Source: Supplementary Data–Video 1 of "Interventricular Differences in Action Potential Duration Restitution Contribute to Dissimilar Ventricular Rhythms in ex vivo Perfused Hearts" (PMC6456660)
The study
The authors induce ventricular tachyarrhythmias by burst pacing (with brief ischaemia-reperfusion if needed) in explanted, Langendorff-perfused Sprague-Dawley rat hearts, compare the rhythms of the left and right ventricles, and test the effects of lidocaine and amiodarone.

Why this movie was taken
It goes with the optical mapping of induced arrhythmias, here in a control heart without drug. Membrane voltage at the epicardial surface was recorded with the dye RH237 and a CMOS camera, with contraction suppressed by blebbistatin, and then converted to phase. The single panel shows the heart surface as a coloured shape on white. Colour gives each point's position in its cycle of activation and recovery, not signal strength; no colour key is shown. In such maps, moving colour bands are travelling waves, and a point where all colours meet is a phase singularity. Which side is the left or right ventricle is not labelled in the frames. Frame interval, playback speed and scale are not given.

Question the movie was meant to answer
How do activation waves travel over the two ventricles during the arrhythmia, and is the pattern the same or different from one region to another and over time?

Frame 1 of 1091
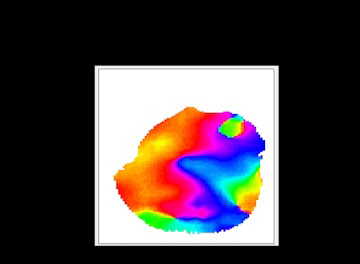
The ventricles are a sheet of electrically coupled myocytes. In each cell, sodium channels drive the upstroke of the action potential, gap junctions pass the current on to neighbours, and potassium currents then restore the resting voltage, leaving the cell briefly refractory. In a normal beat, the Purkinje network activates both ventricles almost together and the wave dies out in refractory tissue. Burst pacing can break this order, letting waves re-enter recovered muscle. RH237 reports membrane voltage here, and blebbistatin uncouples contraction, so phase should reflect electrical activity rather than motion. The movie asks whether both ventricles share one rhythm.

In this frame the epicardium is out of step with itself. Myocytes across one broad flank sit at similar phases, while the opposite flank packs much of the cycle into a short distance, with a tongue of differing phase reaching toward the middle. Near that flank's lower edge many phases converge, a candidate singularity around which a wave could rotate, though one frame shows neither rotation nor direction. A small round island near the upper margin and a strip along the lower margin differ abruptly from their neighbours; they may be separately timed or blocked tissue, or poor signal at the curved edge.

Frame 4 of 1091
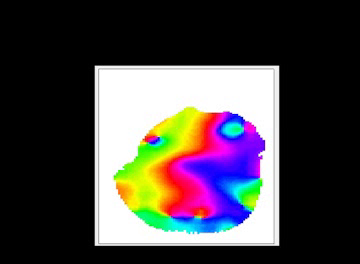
The ventricular myocytes are passing excitation and recovery across the epicardium in a consistent direction: each phase band moves from the broad flank into the central tongue, which is being consumed, and onward to the far margin, where the wedge of lagging tissue shrinks. Without a key, I cannot say which band is the upstroke. Such ordered drift fits a travelling wave passed between coupled cells, though sequential activation from depth could look similar.

The convergence near that wedge's lower edge has lost part of its cycle of phases, so it is not yet acting as a lasting rotor core. Meanwhile, a small patch on the broad flank has run ahead of its neighbours and now gathers nearly all phases, as does a spot by the lower margin. These may be new wavebreaks, where a front meets refractory cells, or weak signals with unreliable phase. The round island now grades into its surroundings on one side, making complete isolation less likely.

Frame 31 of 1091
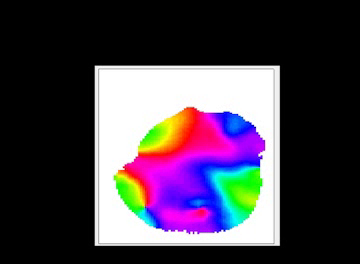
The upper part of the broad flank is leading the ventricular rhythm: its myocytes complete most of a cycle in this interval, and each phase reaches the centre next and the far margin last. The small patch that had run ahead lost its phase convergence but stayed earliest and spread smoothly into its surroundings, so wavebreak now looks unlikely. A wave surfacing from deeper muscle, entering from outside the view, or arising focally would all fit.

Most of the lower margin does not keep this pace. Its cells advance only about a third of a cycle while the centre covers most of one, and several convergence points form and shift along their border. Most vanish once the centre comes back into phase with the strip, leaving one on the lower flank. That one can be followed from the first frame, wandering along the lower border while phases turn about once around it. It could be the free end of a short-lived re-entrant wave, or only the moving edge of a phase slip where refractory cells miss a wave; weak signal at the curved edge could mimic either. No stable rotor is evident. The round island has nearly rejoined its neighbours, so it is not permanently isolated.

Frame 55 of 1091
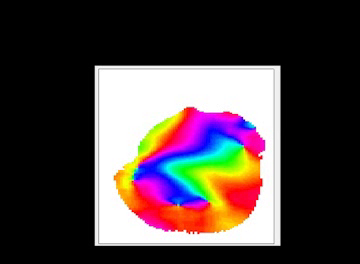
The upper broad flank completes about one more cycle, so the leading rhythm looks fairly regular. The lower part of this flank follows closely, and the two fronts merge into a bent wave converging on the centre and far margin. Probably one source feeds both by paths of different length, though two sources remain possible.

Two regions fail to keep pace. The lower margin again advances only a fraction of a cycle, and now the far upper corner almost stalls while the tissue beside it moves on, so phases converge where they meet late in the interval. Refractory or poorly coupled myocytes probably block the wave there, leaving free ends. The gradients imply these ends curl in opposite directions, one toward the corner and one toward the lower margin. The wave end already on the lower flank persists almost throughout and turns about another half revolution, then vanishes as a partner of opposite handedness closes on it. With the turn before, that makes roughly one and a half, so brief re-entry there is plausible. It still sits on the border of a strip that hardly advances, where a line of block could give the same convergence, and weak edge signal could exaggerate the stalling.

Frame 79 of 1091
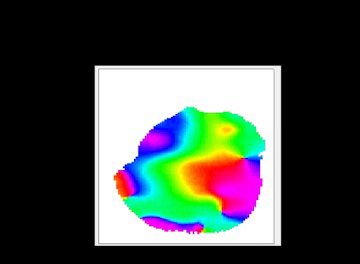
The ventricular wave now curls at both of its broken ends, the strongest sign of re-entry so far. As excitation crosses the centre toward the far margin, phases turn about two-thirds of a revolution around the convergence point at the upper corner, which persists with little drift. They turn the opposite way, slightly less far, around the lower point, which wanders toward the lower margin. This resembles figure-of-eight re-entry, with two arms sharing a central path, but neither completes a turn in this interval, so a wave repeatedly breaking at blocked tissue remains possible.

Flank, centre and far margin keep nearly the same pace, each advancing about 0.6-0.8 of a cycle, as expected if one rhythm of roughly 32 frames per cycle drives them all. The next phases appear early on the upper flank, at its outer tip and along the lower edge, suggesting several breakthroughs or entry from outside view. The round island and a small spot in the lower centre each run through an extra part-cycle while their neighbours do not, perhaps local reactivation, though weak signal could produce the same loop.

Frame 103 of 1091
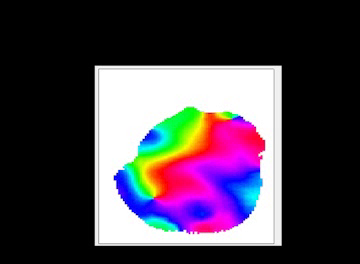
The figure-of-eight pattern breaks up. The lower broken end drifts into the lower margin and disappears first. The upper-corner end turns about another half revolution before it, too, moves off the far margin. Added to the earlier two-thirds, that makes roughly one full turn, so I now favour brief re-entry there, although the circuit could continue out of view or deeper in the wall.

Much of the epicardium keeps conducting: the upper flank and centre each advance most of a cycle, and the flank still leads. In the lower centre, a small patch runs ahead of its surroundings between paired convergence points and completes about one and a quarter cycles while the muscle around it advances about half of one. The pair vanishes, and the patch ends slightly behind its neighbours, having gained a cycle. Local re-excitation or a deep breakthrough could do this, but so could a weak signal whose phase is unreliable. Most of the lower margin still lags.

A new lasting convergence moves inward from the outer flank tip, with the opposite handedness to the upper-corner one, but turns only slightly. The ventricles thus lose wave ends at boundaries while wavebreak elsewhere supplies others, more like meandering re-entry than one anchored rotor.

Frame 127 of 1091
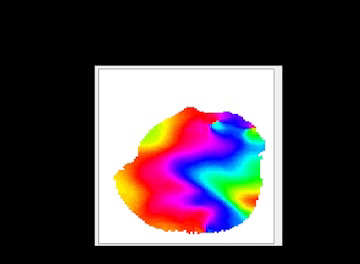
The ventricular wave regains a figure-of-eight shape, so the breakup I described last time was temporary, but one of its ends is in a new place. Excitation again leaves the broad flank and crosses the centre. A new convergence sits almost still at the upper edge, about a third of the heart's width from the far-margin site where the earlier upper end turned, while the one from the flank tip drifts along the lower border; phases turn roughly half a revolution around each, in opposite directions. The new upper end has the same handedness as the lost one, so the wave is breaking in the same sense at more than one upper site, perhaps where cells recover late or couple poorly. Neither end completes a turn here.

Both ends then weaken. The lower one runs into the margin after merging with an early-activating patch, probably a breakthrough from deeper muscle, and the lower margin nearest the flank comes back into phase with it after advancing less. The upper one splits into a close pair around a shrinking, lagging pocket. What remains is a nearly continuous bent front. Its phase bands crowd along a diagonal toward the far lower margin, where conduction is probably slower, and the cells beyond still lag the flank by nearly a cycle.

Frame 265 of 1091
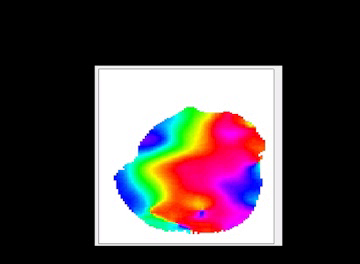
The ventricles settle into a repeating route. Flank, centre and far margin each complete a little over four cycles, about one per 32 frames, and each time the same bent wave sweeps from the broad flank through the centre to the far margin. That fits a steady driver at or beyond the flank, either a focus or a circuit out of view, more than a lasting figure-of-eight.

The interval begins with a burst of wavebreak around frames 139-165, when eight or more convergence points coexist, nearly all near the edges. During it one end on the diagonal lasts close to a full cycle and turns almost once, and an opposite end comes and goes at the upper far margin, so brief re-entry accompanies the burst before the front closes. Most of the lower margin completes only one or two cycles. It therefore misses waves repeatedly, and its moments of rejoining the front are coincidences of phase more than recovery of the rhythm. Refractory or poorly coupled myocytes would explain this. The round island instead gains about two cycles on its neighbours; extra firing or a weak, mixed signal would fit better than block.

The bands no longer crowd along the diagonal but where the flank meets the centre. This weakens my earlier inference of fixed slow conduction there; crowding may partly follow the phase itself, such as a rapid upstroke.

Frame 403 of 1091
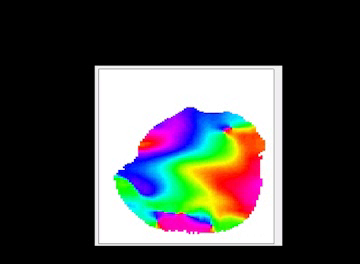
The flank still drives most of the ventricular surface: the bent wave keeps crossing from flank to centre to far margin, for a little over four cycles at an unchanged pace. The lower margin keeps a different, slower rhythm, its cells completing between less than one and about two and a half cycles. They first sit across a sharp phase step from the centre, then nearly rejoin it, then slip again behind a chain of convergence points. By the end, a strip is about half a cycle out. Recurrent conduction block would explain this, though weak edge signal remains possible.

Disorder does not stay at the periphery, as I said last time. Paired convergences briefly enter the centre around a tongue of out-of-step tissue, probably cells that missed a wave or fired early. The centre then recovers a continuous front, so this wavebreak starts no lasting rotor.

The round island again falls out of step, with convergence points beside it, and again gains cycles on its neighbours, about one and a half here. Simple block would make it lose cycles, so a local weak or mixed signal, or extra local firing, is likelier than poor coupling alone.

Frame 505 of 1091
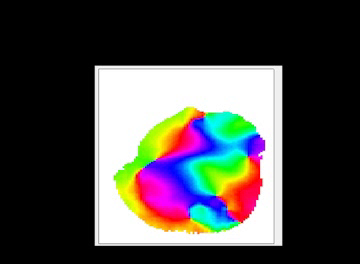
The bent wave keeps driving the ventricles for about three cycles, with flank and centre at similar rates, but by the end it is more fragmented. It starts out orderly: the lower margin nearly rejoins the centre, leaving one clear wave end, on the lower flank. The front then steepens near the outer flank tip and finally breaks, so leading tissue lies directly against much later tissue between two convergence points. Conduction there probably slows and then fails in incompletely recovered myocytes.

A small spot in the lower centre repeatedly pulls ahead, goes round an extra part-cycle and then appears to lag: it completes about five cycles while its neighbours complete about three. By the end a broader patch there is a quarter to a third of a cycle late, edged by convergence points. Extra local activation could explain the gained cycles, though weak signal is at least as likely. Other convergences form at the upper edge and far margin; none visibly completes a turn yet.

The lower margin nearest the flank comes into phase with the flank rim by the end, and both lead inward. Its cells still completed only about one to two and a half cycles here, so the shared phase does not mean a shared rate.

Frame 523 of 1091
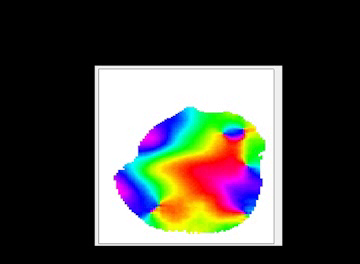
The ventricular wave first repairs several breaks, then breaks elsewhere, so conduction failure is intermittent. The steep step near the outer flank tip and the break at the upper edge smooth into a continuous front. The lagging lower-centre patch shrinks to a spot and catches up, which suggests delayed activation rather than a lasting barrier.

At the far margin, two oppositely handed wave ends persist as the flank and centre advance roughly half a cycle. Phases turn about half a revolution around the upper one, which barely moves. It first appeared late in the previous interval, so it has now carried the wave about one full turn, near the site where the upper end turned once early in the recording and with the same handedness. The lower one drifts along a diagonal to the margin. This is again figure-of-eight re-entry, at least briefly. Bands crowd along that diagonal as they did before, so I now give slow conduction or block there more weight.

A convergence pair then appears on the lower flank, where the rim advances but the tissue just inside lags, probably still refractory. Another pair brackets the round island, again out of step.

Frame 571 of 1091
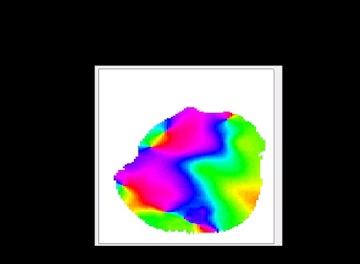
The ventricular centre completes roughly one and a half cycles, and the source of its wave now looks easier to place. A patch inside the upper flank becomes earliest on all sides, ringed by lagging tissue, then spreads across the flank while the rim falls behind. This favours breakthrough from deeper muscle or a focus over entry from outside view, at least for this beat.

At the far margin, the lower wave end leaves the surface early. Phases turn about three-quarters of a revolution more around the upper one before the front closes. It stays one continuous end with little drift, so since its appearance it has made nearly two turns, the longest re-entry so far. That is still short: other studies of rat hearts count a rotating driver as significant only from two rotations (PMC7983010).

The lower-centre spot completes only about half a cycle while its neighbours complete one and a half and come back into phase with it. It probably missed a wave, so my earlier reading of simple delay was incomplete, though weak signal remains possible. The lower margin also stalls again, leaving convergence points along its border.

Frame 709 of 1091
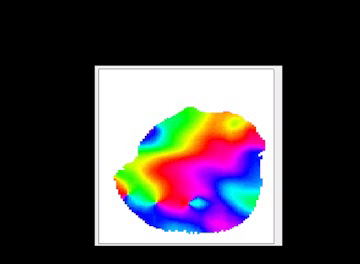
The bent wave keeps crossing from flank to centre to far margin, a little over four times at the same pace, with the far margin still nearly a cycle behind. The upper flank patch first rejoins its ring of lagging tissue and leads again. Later the earliest cells sit at the rim, and the outer tip leads separately, gaining about a cycle on the rest. My preference for one deep breakthrough or focus inside the flank therefore weakens; a shifting source, or entry from outside view, fits as well.

Re-entry returns at the far margin. After the front briefly becomes almost unbroken, with the lower margin leading inward alongside the flank rim, a wave end appears at the same upper far-margin site, with the same handedness as before, and turns about once (around frames 645-681). An opposite end stays on the lower flank for most of that turn. The recurrence makes a local cause likely, such as late recovery, poor coupling or fibre direction. The front also splits near the upper edge and flank tip, and twice a close pair opens and closes in the centre.

The lower-centre spot lags, then runs ahead, then lags again, and completes about one cycle fewer than its neighbours, so simple late recovery no longer suffices; unstable local capture or weak signal is likelier. The round island ends nearly in step.

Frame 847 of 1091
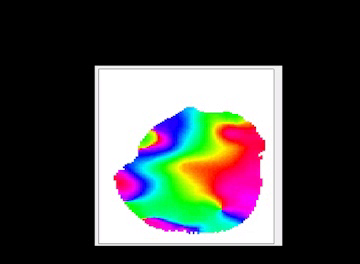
The bent wave keeps crossing the ventricles, for a little over four cycles at the same pace, but its supply is less fixed than it looked. The upper flank edge and the outer tip now repeatedly form separate early patches whose fronts merge before reaching the centre. The tip leads at one point, and by the end the upper edge does, having gained about a cycle on the muscle beside it. My idea of one source feeding both by paths of fixed length therefore weakens; two breakthroughs, or one source with varying conduction, fit better.

After a convergence pair opens and closes in the centre, clear figure-of-eight re-entry develops. From about frame 791 to 839 a wave end sits at the upper far margin, the site used before and with the same handedness, and turns about one and a half times. Opposite ends turn with it: one on the lower flank for about one turn, then one at the foot of the diagonal for nearly one. Excitation thus passes through the centre and curls outward at both sides. Both sites probably hold muscle that recovers late or conducts poorly.

The lower-centre spot merges into a broad, nearly synchronous lower region. Most of this region now joins the flank's wave, but a marginal strip remains out of step. The round island stays only slightly offset.

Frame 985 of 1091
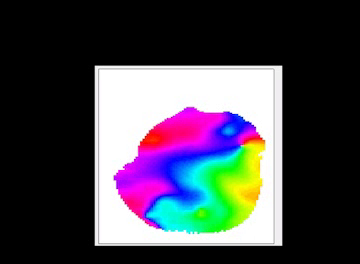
The bent wave still drives most of the ventricles for roughly four cycles at the same pace, and the far margin still runs nearly a cycle late. Its supply keeps shifting: upper flank edge and outer tip lead together, then the tip alone, then the edge. By the end the upper edge and lower flank are slightly ahead, with the tip between them nearly in phase. Varying exit from deeper muscle or a circuit out of view would probably fit better than one fixed focus.

Late tissue at the far margin twice reaches into the centre as a sharp wedge edged by a convergence pair, but the front closes again each time. Around frames 911-955 the upper far margin again holds a wave end of its usual handedness, which turns about once, while opposite ends drift along the lower flank and lower centre. This is another brief re-entry at a recurrent site. A further end appears near the upper corner as the interval closes. The lower margin joins the flank, then slips again, completing only one to two cycles.

The lower-centre spot now lags its neighbours nearly every time it stands out, which restores some weight to late activation over the unstable capture I favoured earlier, though weak signal remains possible.

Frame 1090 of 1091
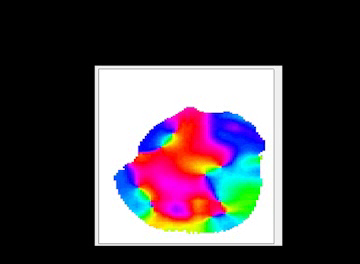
The bent wave drives the ventricles for a little over three more cycles. After a fragmented start, with convergence points at the flank edge, tip and lower centre, the middle of the interval is the better ordered part: the front becomes nearly unbroken across the centre, with the lower margin joining in, before that margin slips again. A wave end of the usual handedness turns about half a revolution at the upper far margin, twice. Another returns at nearly the same place on the lower flank, a cycle to a cycle and a half apart and absent in between, favouring recurrent local block over a persistent rotor.

Over the last dozen or so frames the map fragments: paired convergences appear on the upper flank, lower flank, centre and diagonal. Fronts may meet unrecovered myocytes, but phase estimates are often unreliable at the end of a recording, so I give this little weight.

The lower-centre spot now lags in some cycles and leads in others, so I withdraw my return to late activation; unstable capture or weak signal fits better.

Overall, flank, centre and far margin share one repeating rhythm while the lower margin runs much slower. Re-entry recurs briefly at the upper far margin, up to about two turns, but no stable rotor is shown; the regions cannot be assigned to left or right ventricle.

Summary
Ventricular myocytes form one electrically coupled sheet. Gap junctions pass each sodium-channel upstroke to neighbours, and cells that have just fired stay refractory until potassium currents restore them. A wave that meets unrecovered muscle can break, and its free end can curl into recovered tissue.

In this heart, a bent wave repeatedly crossed the epicardium from the broad flank through the centre to the far margin. Flank, centre and far margin each completed 34-35 cycles, one per about 32 frames, and the pace did not drift. Most of the lower margin, about a tenth of the mapped surface, completed only about 10-23. Wave ends formed mostly near the edges. At the upper far margin an end of the same handedness kept returning and turned about once or more in five episodes: frames 51-97, 491-549 (nearly two turns, the longest), 645-681, 791-839 (about one and a half) and 911-955. Ends of opposite handedness favoured the lower flank and the diagonal, so the pattern at times resembled figure-of-eight re-entry (frames 55-85, 505-527 and 791-839). The earliest site shifted between the upper flank and the outer tip (frames 571-985). The final fragmentation (about frames 1077-1090) may be an artefact of phase estimation at the recording's end.

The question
The movie answers this partly. Waves travel mainly from flank to centre to far margin, and these regions share one rate throughout, with the far margin late by about three-quarters of a cycle or more (frames 265, 403, 709 and 985). The lower margin is the exception: it misses waves throughout, with no fixed ratio to the rest, and only at times comes back into phase. The route and rate stay the same over time, while wavebreak and brief re-entry come and go. No stable rotor is shown. Other studies of rat ventricular fibrillation count a rotating driver as significant from two rotations, and their hearts before drug reached maxima of about five to eight (PMC7983010); here the longest made nearly two. Left and right ventricle are unlabelled, and without a time scale I cannot give rates per second, so the movie alone cannot show whether the two ventricles differ in rhythm.

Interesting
The lower margin runs slower than the rest (frames 31, 265, 403 and 571). This could be conduction block of varying degree into muscle that recovers late. I am confident that its mapped phase advances more slowly, less sure why, since weak signal at the curved edge could mimic it. The round island gains about eight cycles instead, which also suggests that phase is unreliable in small areas near the edge. Raw voltage traces, local signal-to-noise and a second camera facing that edge would test it; pacing at several rates would show whether block depends on rate.

The earliest site shifts between upper flank and outer tip, and once lies inside the flank (frame 561). A deep circuit with varying exits, or two breakthroughs, could explain this. My confidence is low to moderate. Panoramic mapping with transmural electrodes would separate these from entry out of view.

Wave ends return at the upper far margin with one handedness and at the lower flank mostly with the other (frames 79, 523, 665 and 809). A bent wave that always arrives from the flank and curls outward around late or blocked muscle would give this, and local fibre direction or poor coupling may fix the sites. Lines of conduction block can also produce convergence points without a rotor (PMC8494009). My confidence is high for recurrence, low for cause. Maps of conduction-block lines, compared with action potential duration, conduction velocity, connexin-43 and fibre histology at the same sites, would test it.

